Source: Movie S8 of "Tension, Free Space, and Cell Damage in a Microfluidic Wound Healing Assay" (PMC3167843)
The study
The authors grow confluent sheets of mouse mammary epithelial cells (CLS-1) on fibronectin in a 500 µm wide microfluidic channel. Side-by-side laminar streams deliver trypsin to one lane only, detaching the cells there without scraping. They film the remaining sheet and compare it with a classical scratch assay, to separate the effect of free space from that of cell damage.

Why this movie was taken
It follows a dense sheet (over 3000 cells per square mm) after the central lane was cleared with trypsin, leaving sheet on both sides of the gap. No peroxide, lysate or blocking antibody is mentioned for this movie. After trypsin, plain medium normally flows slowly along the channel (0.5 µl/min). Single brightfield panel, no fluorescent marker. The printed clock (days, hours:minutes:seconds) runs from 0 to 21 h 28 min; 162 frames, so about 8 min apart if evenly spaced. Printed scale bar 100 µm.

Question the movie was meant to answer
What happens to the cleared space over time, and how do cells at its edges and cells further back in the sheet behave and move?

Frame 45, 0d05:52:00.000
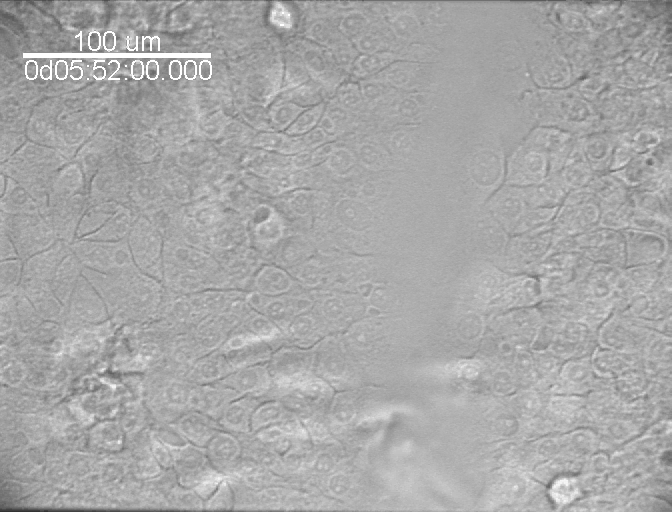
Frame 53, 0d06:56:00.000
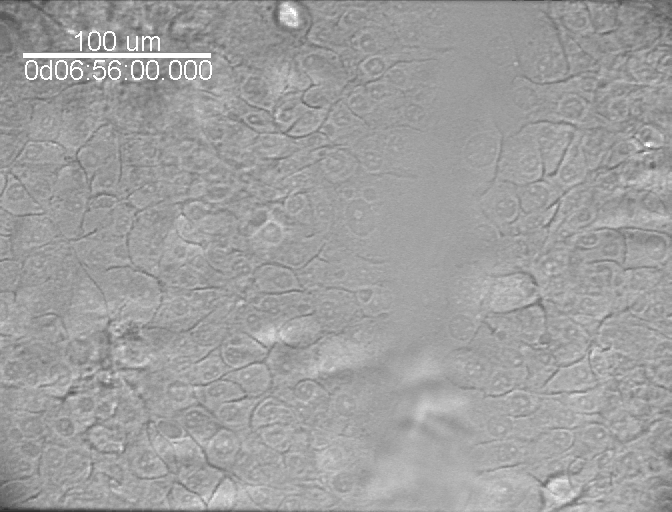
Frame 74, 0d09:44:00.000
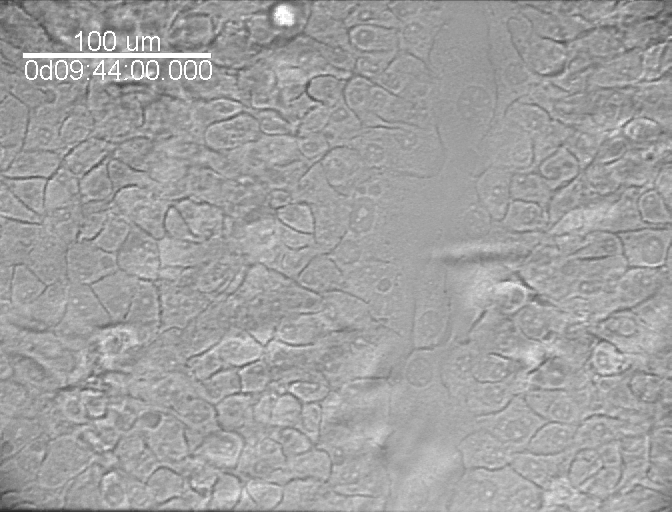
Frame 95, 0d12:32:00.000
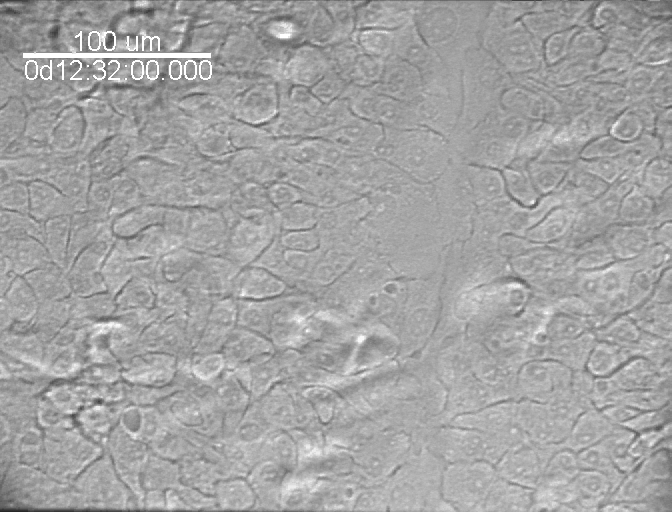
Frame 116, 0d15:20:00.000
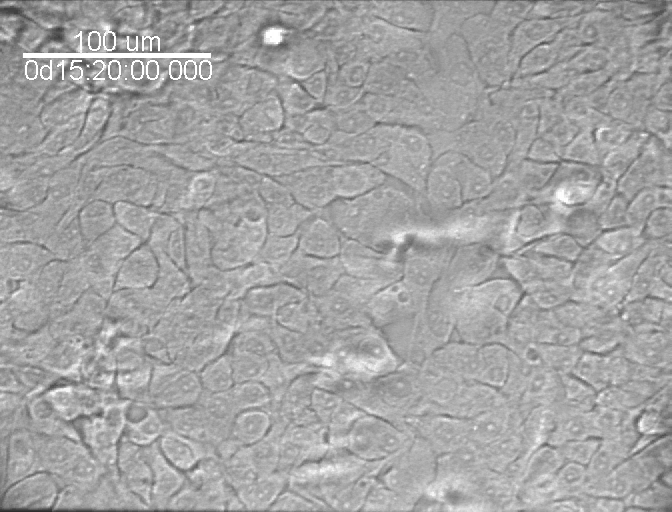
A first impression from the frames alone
The early domed cell and the late compact cell on the right may be one contraction site lasting about 15 h. Seen: the thick border cell at 5–6 h, the tailed dome at about 7–10 h, the smooth dome at 12–15 h, the raised cell within a triangular frame at 16–20 h and the compact refractile cell at 21.5 h all occupy nearly the same place while neighbours rearrange. The notes treat them as separate events. No division or expulsion is seen there. Inference: one cell, or one fixed mechanical focus, may stay contracted without completing mitosis or extrusion. A senescent, polyploid, mitotically arrested or trypsin-injured cell are all possible, as is a site of high adhesion on the floor.

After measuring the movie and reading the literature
One cell explains several raised-cell sightings
Several sightings of a raised cell beside a closing gap in one cell sheet are probably a single cell, followed by its nucleus for about 15 hours while it drifted about 25 micrometres and changed brightness; whether it was contracting was not measured.

The first reader asked whether several raised cells on the right of the closing gap are one cell or one fixed contraction site. Contraction cannot be tested here: the movie is brightfield, with no measure of height or force, and no second case exists. What can be tested is identity and position, in one cell of one movie.

Identity holds fairly well. Tracks of the small right-hand nucleus begun at frames 36, 92 and 162 agree within about 4 px from frame 54 onward, and no division, expulsion or replacement is seen. The three starts share images and method, so this is not fully independent proof, and the same kind of tracker failed a round-trip test on 316 of 374 grid patches. The link is weak at frames 37-47, and at 72-89 a second disc lies beside the nucleus.

The position is not fixed. The nucleus moves about 25 um, roughly 12 um more than 17 right-sheet patches; stage drift is unmeasured.

Evidence on continuous raising is mixed. The cell looks flatter at about frames 108-118 and 126, and its brightness percentile drops from 98 to 79 and briefly to 48. Yet only 1 of 139 frames falls below the sheet median and 10 of 118 below the 75th percentile. The site is therefore variably, but mostly, brighter than the sheet. That leaves sustained contraction possible.

A pale out-of-focus patch complicates the view. It is present in bare space beside this edge from frame 1, before the cell arrives, and moves with the stage jump, so it belongs to the specimen. In S9 it shifts right, then left, while the right sheet barely moves. It usually sits outside the box used for the nucleus-centred measure, so it is not shown to cause that signal.

A late change is seen: the nucleus darkens from about frame 151, strongly at 158-162, and the cell becomes compact. Spaces beside it appear at 116-126, are unclear at 130-134 and return by 146. Retraction, detachment or death is inferred; filming stops before the outcome.

The passages read in the source paper do not discuss this cell. Its Fig S5A displays it twice, with printed times that disagree with the movie clock. The nearest paper opened reports shrinkage for about 6.5 min before live extrusion. On-and-off spaces over 6 h around one unrepeated cell are all that would be new, so interest is low.

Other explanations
(1) One cell contracted throughout (senescent, polyploid, injured): for - same nucleus, bright or high-contrast in most frames; against - looks flatter at about 108-118 and 126, dips in brightness, no obviously enlarged nucleus (eye estimate only). Contraction untested. About 0.25.
(2) Mitotic arrest: against - nucleoli visible by eye until about frame 157. About 0.01.
(3) Fixed adhesive or raised floor site: against - nucleus moves about 25 um, and the glow moves relative to the right sheet in S9; not excluded, as stage drift is unmeasured. About 0.07.
(4) Different cells in turn: for - weak link at 37-47, second disc at 72-89, most grid patches failed the tracker test; against - three starts agree. About 0.15 for frames 48-162.
(5) Pure optical artefact: glow is present before the cell; against - sharp borders, spaces, nucleus and final darkening. About 0.05.
(6) Slow unfinished extrusion from about 15 h: for - spaces and late darkening; against - spaces not clearly open at 130-134, no expulsion filmed. About 0.15.
These overlap and need not sum to 1.

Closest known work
PMC12571905 (opened by passages) is nearest: crowded MDCK cells shrink, with brightened junctions, for about 6.5 min before live extrusion; about 70% of extruding cells do so, and the text gives 8 of 750 filmed cells shrinking without extruding. Same: spaces appear around one cell in a dense sheet. Differs: minutes, completed extrusion, phase contrast, no wound. Left as new: only spaces seen on and off for about 6 h around 1 cell, without a filmed outcome.
PMC7349681 (opened by passages): extrusion review; says morphology alone poorly separates mechanisms. No such retained cell in the passages read.
PMC11378474, PMC4510701 and PMC5520696: search openings only, not opened; context on crowding, gap closure and envelopment before apoptotic extrusion.

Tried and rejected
First glow tracker locked on to a neighbouring bright rounded cell; replaced by one seeded on the glow. No near-identical consecutive frames were found. Gap texture gave no reliable stage drift. A camera-fixed glow was rejected by the frame 13 jump; a floor mark is disfavoured, not excluded. My earlier claims of complete flattening and of glow causing much of the dome were withdrawn after rechecking checks. Not done: false-agreement rate of the tracker, segmented nuclear size, area of the spaces, cell height.

